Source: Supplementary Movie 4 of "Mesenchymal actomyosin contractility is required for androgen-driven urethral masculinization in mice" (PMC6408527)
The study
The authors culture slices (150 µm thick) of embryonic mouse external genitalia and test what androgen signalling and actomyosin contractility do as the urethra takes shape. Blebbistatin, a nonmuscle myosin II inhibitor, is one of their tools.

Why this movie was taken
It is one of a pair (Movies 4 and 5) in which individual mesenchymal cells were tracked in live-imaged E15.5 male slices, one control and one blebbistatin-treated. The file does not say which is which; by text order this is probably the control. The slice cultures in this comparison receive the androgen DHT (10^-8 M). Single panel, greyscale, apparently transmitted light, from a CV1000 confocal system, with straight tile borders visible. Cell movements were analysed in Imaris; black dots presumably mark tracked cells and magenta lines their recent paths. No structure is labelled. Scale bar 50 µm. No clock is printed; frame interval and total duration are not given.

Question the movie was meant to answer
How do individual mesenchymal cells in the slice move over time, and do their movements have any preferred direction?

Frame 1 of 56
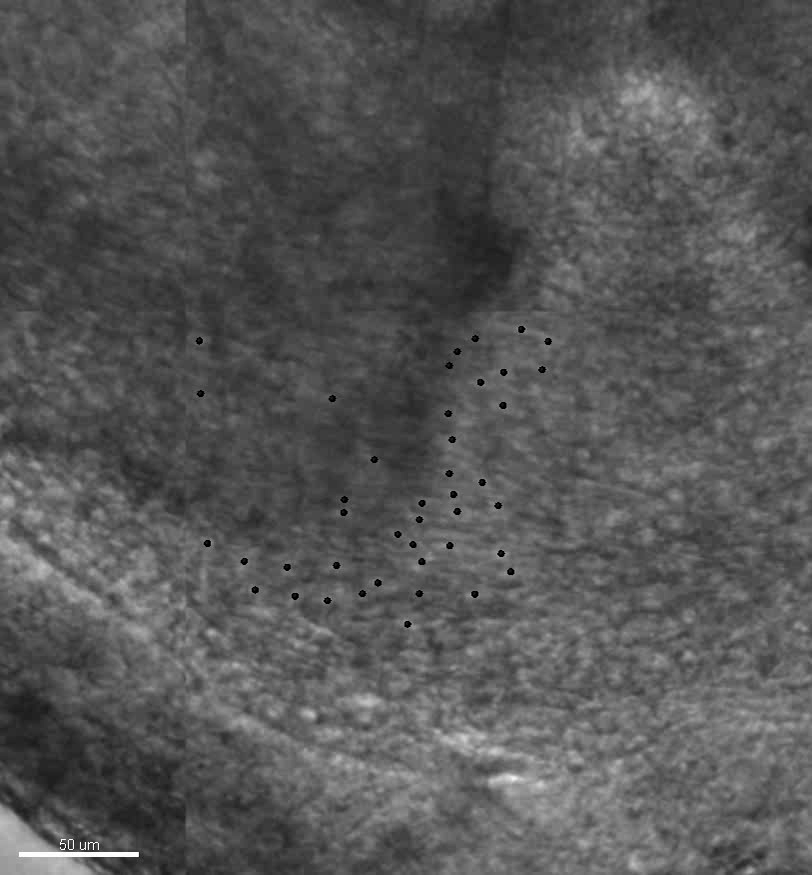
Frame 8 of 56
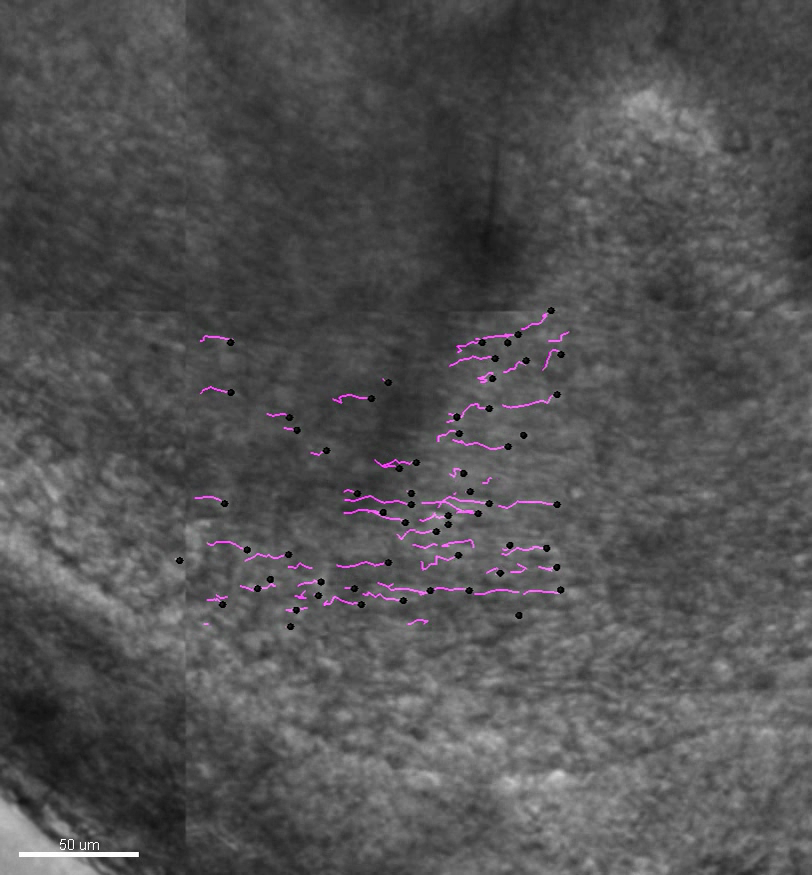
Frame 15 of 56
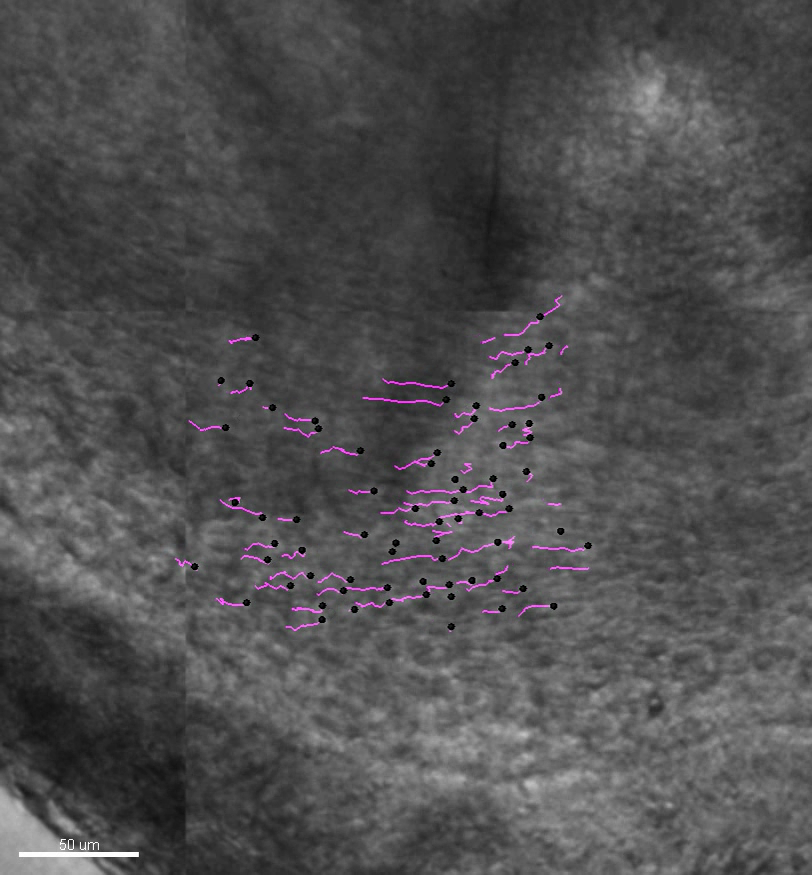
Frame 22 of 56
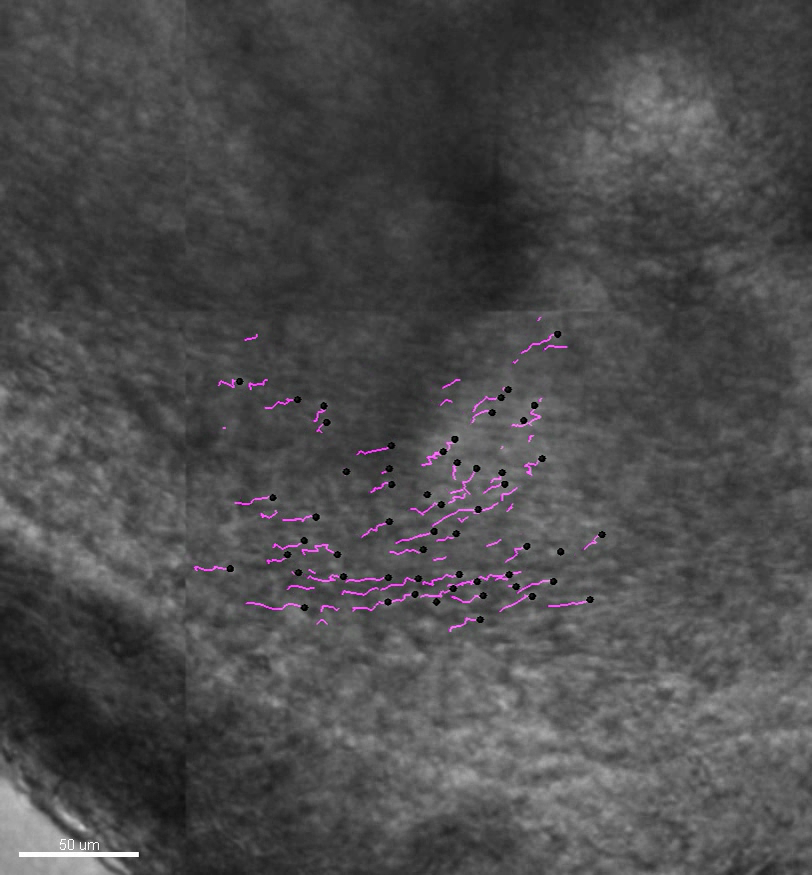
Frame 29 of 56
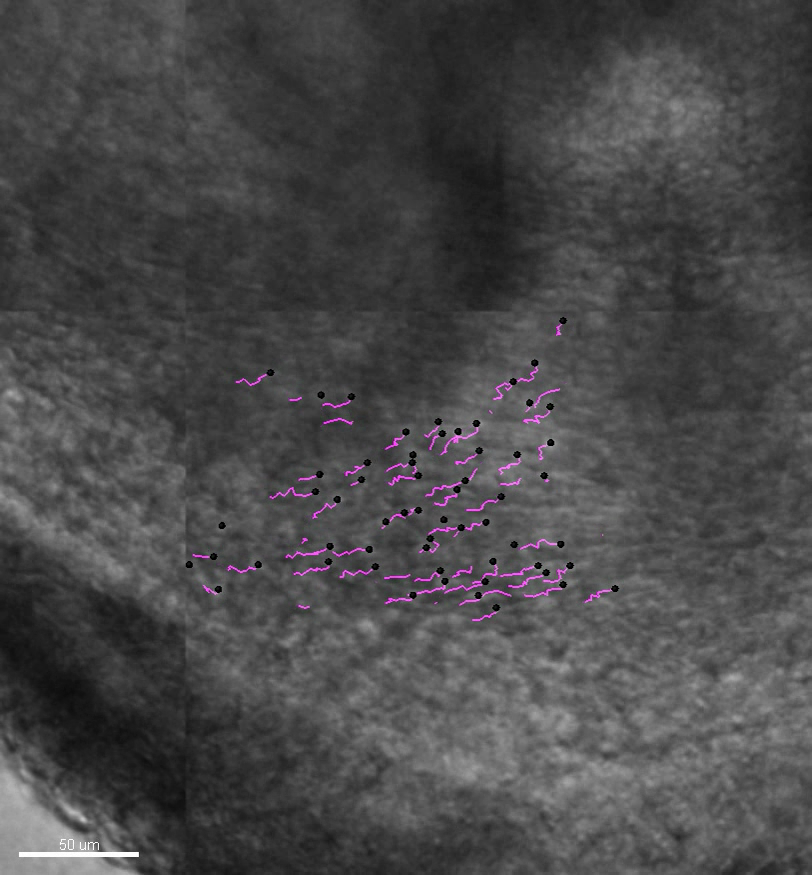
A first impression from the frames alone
The dark region's lower taper retreats or is overrun while lighter, grained mesenchyme takes its place. Early frames show a dark taper running from the base of the thin dark line down into the marked cells. From about frames 22-29 a lighter wedge with mesenchyme-like texture cuts across it, and by frames 45-56 most of the lower taper is no longer distinct, while the upper dark region and thin line stay in place. The notes treated the dark region as a stable landmark. Other work describes mesenchyme gathering between the urethra and the surface during masculinisation. If the taper is urethral epithelium, this could be its ventral extension withdrawing or being crossed by mesenchyme. Its identity is inferred, and a focus shift or tissue sliding in from another depth could look the same.

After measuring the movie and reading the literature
Dark flank borders retreat past medially moving cells
In one androgen-treated slice of embryonic mouse genitalia, the dark zones on both sides of the midline shrink back over about 14 hours while the tissue there moves toward the midline; the dark taper is one of two flank zones, not the urethra withdrawing, and its fading may be partly or wholly optical.

What could not be tested comes first: there are no z-planes, no epithelial label and no independent slice showing the same retreat. The cause is therefore open.

The first reader saw a dark taper vanish as paler, grained tissue replaced it. The event is real in this slice. The taper's lower edge climbs about 56 um, and all 20 threshold and column combinations agree in direction.

The wide-view Movie 2 changes what the taper is. Movie 4 is a mirrored crop of one flank of that same slice, filmed at 15 min per frame, so the event takes about 14 h. The dark region is one of two wings beside a pale midline wedge. Both wings shrink, from about 30% to 3% dark area, while a midline strip darkens from 4% to 71%. Two off-midline wings are poor candidates for the ventral extension of the urethral plate, which the paper's sections show in the midline. Raw grey levels show that the wings brighten only slightly; most of the relative change is darkening of the midline and dorsal flank.

I then followed patches of tissue from inside both wings. All 78 moved toward the midline, and 66 became paler relative to the field, but 22 were still dark at the end. The border receded relative to the tissue in 28 of 30 comparisons on one flank and 25 of 33 on the other, the last third on the second flank being no better than chance. The tissue slid mostly along the border. It clearly opposed the border in only one of six flank-phases. So the taper is not simply pushed back, but neither do cells pour straight through it.

The reading I favour, at about 55%, is that opaque lateral mesenchyme redistributes from the flanks to a midline strip during convergence. An optical account, at about 35%, remains strong: on the second flank fixed positions brightened as much as followed tissue, and contrast loss nearby shows that focus or thickness changes. DHT Movie 1 shows midline darkening but no clear wing retreat. In blebbistatin Movie 3 the dark bands grow, but its anatomy differs, so this says little about myosin.

The source paper already reports medial migration, condensation, confluence and a midline seam. A 2024 study shows labelled mesenchyme filling the ventral space. What remains is one unreported detail in one slice: a border that recedes past the tissue. A z-stack with E-cadherin and nuclear labels would decide.

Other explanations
R1, optical or depth effect (about 35%): a blurred shadow from another depth, or slice flattening, retreats while in-focus tissue moves independently. For: the edge does not move with the grain; fixed positions brighten as much as followed tissue on one flank; fine contrast falls elsewhere (upper dark 4.2->2.5%, ventral 7.6->5.1%). Against: bilateral and steady over hours; fine contrast in the taper itself does not fall (4.4->4.8%); drift only about 0-2 px per 10 frames.
R2, urethral epithelium withdrawing ventrally (about 4%): two off-midline wings and 78 of 78 seeds moving medially are against it; the paper's sections put the urethral plate in the midline. No label excludes it outright.
R3, a dark tongue physically pushed back (about 4%): tissue normal velocity is near zero or opposite in 5 of 6 flank-phases. In the sixth (Movie 4 flank, last third), tissue retreat could account for just under half of the edge's speed.
R4, tile border or display scaling alone (about 2%): raw levels and both flanks agree in direction.

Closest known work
PMC6408527 (source, opened): same slice; medial migration, condensation, confluence and seam already reported.
PMC11623300 (opened at passages; nearest outside paper): 150 um E15.5 penis slices, labelled Nr5a1-lineage mesenchyme migrates medially and fills the ventral space by 48 h (77% of n=9). Same: bilateral mesenchyme closing on the midline. Different: labelled cells; no dark border described in the passages read.
PMC9379613 (opened, searched words not found): a review. PMC11180704: not in the open collection. PMC6562562: abstract only.
LEFT AS NEW: only that, in one slice, the border of the opaque flank zone recedes relative to the tissue in it.

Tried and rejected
My first draft said cells move opposite to the edge; the later two-flank test narrows this to 'the edge recedes relative to the tissue', with clear opposition in 1 of 6 flank-phases. Re-linked Imaris dots near the edge gave a faster medial motion (+3.1 px/frame, 480 steps) than block matching (+1.5 to +2.3); my linking assumed a medial step, so the dots are secondary evidence. Edge finding at x=300-380 was too noisy. Movie 1 gave no clear retreat and Movie 3's box measure is coarse. Literature searches found no report of the border.

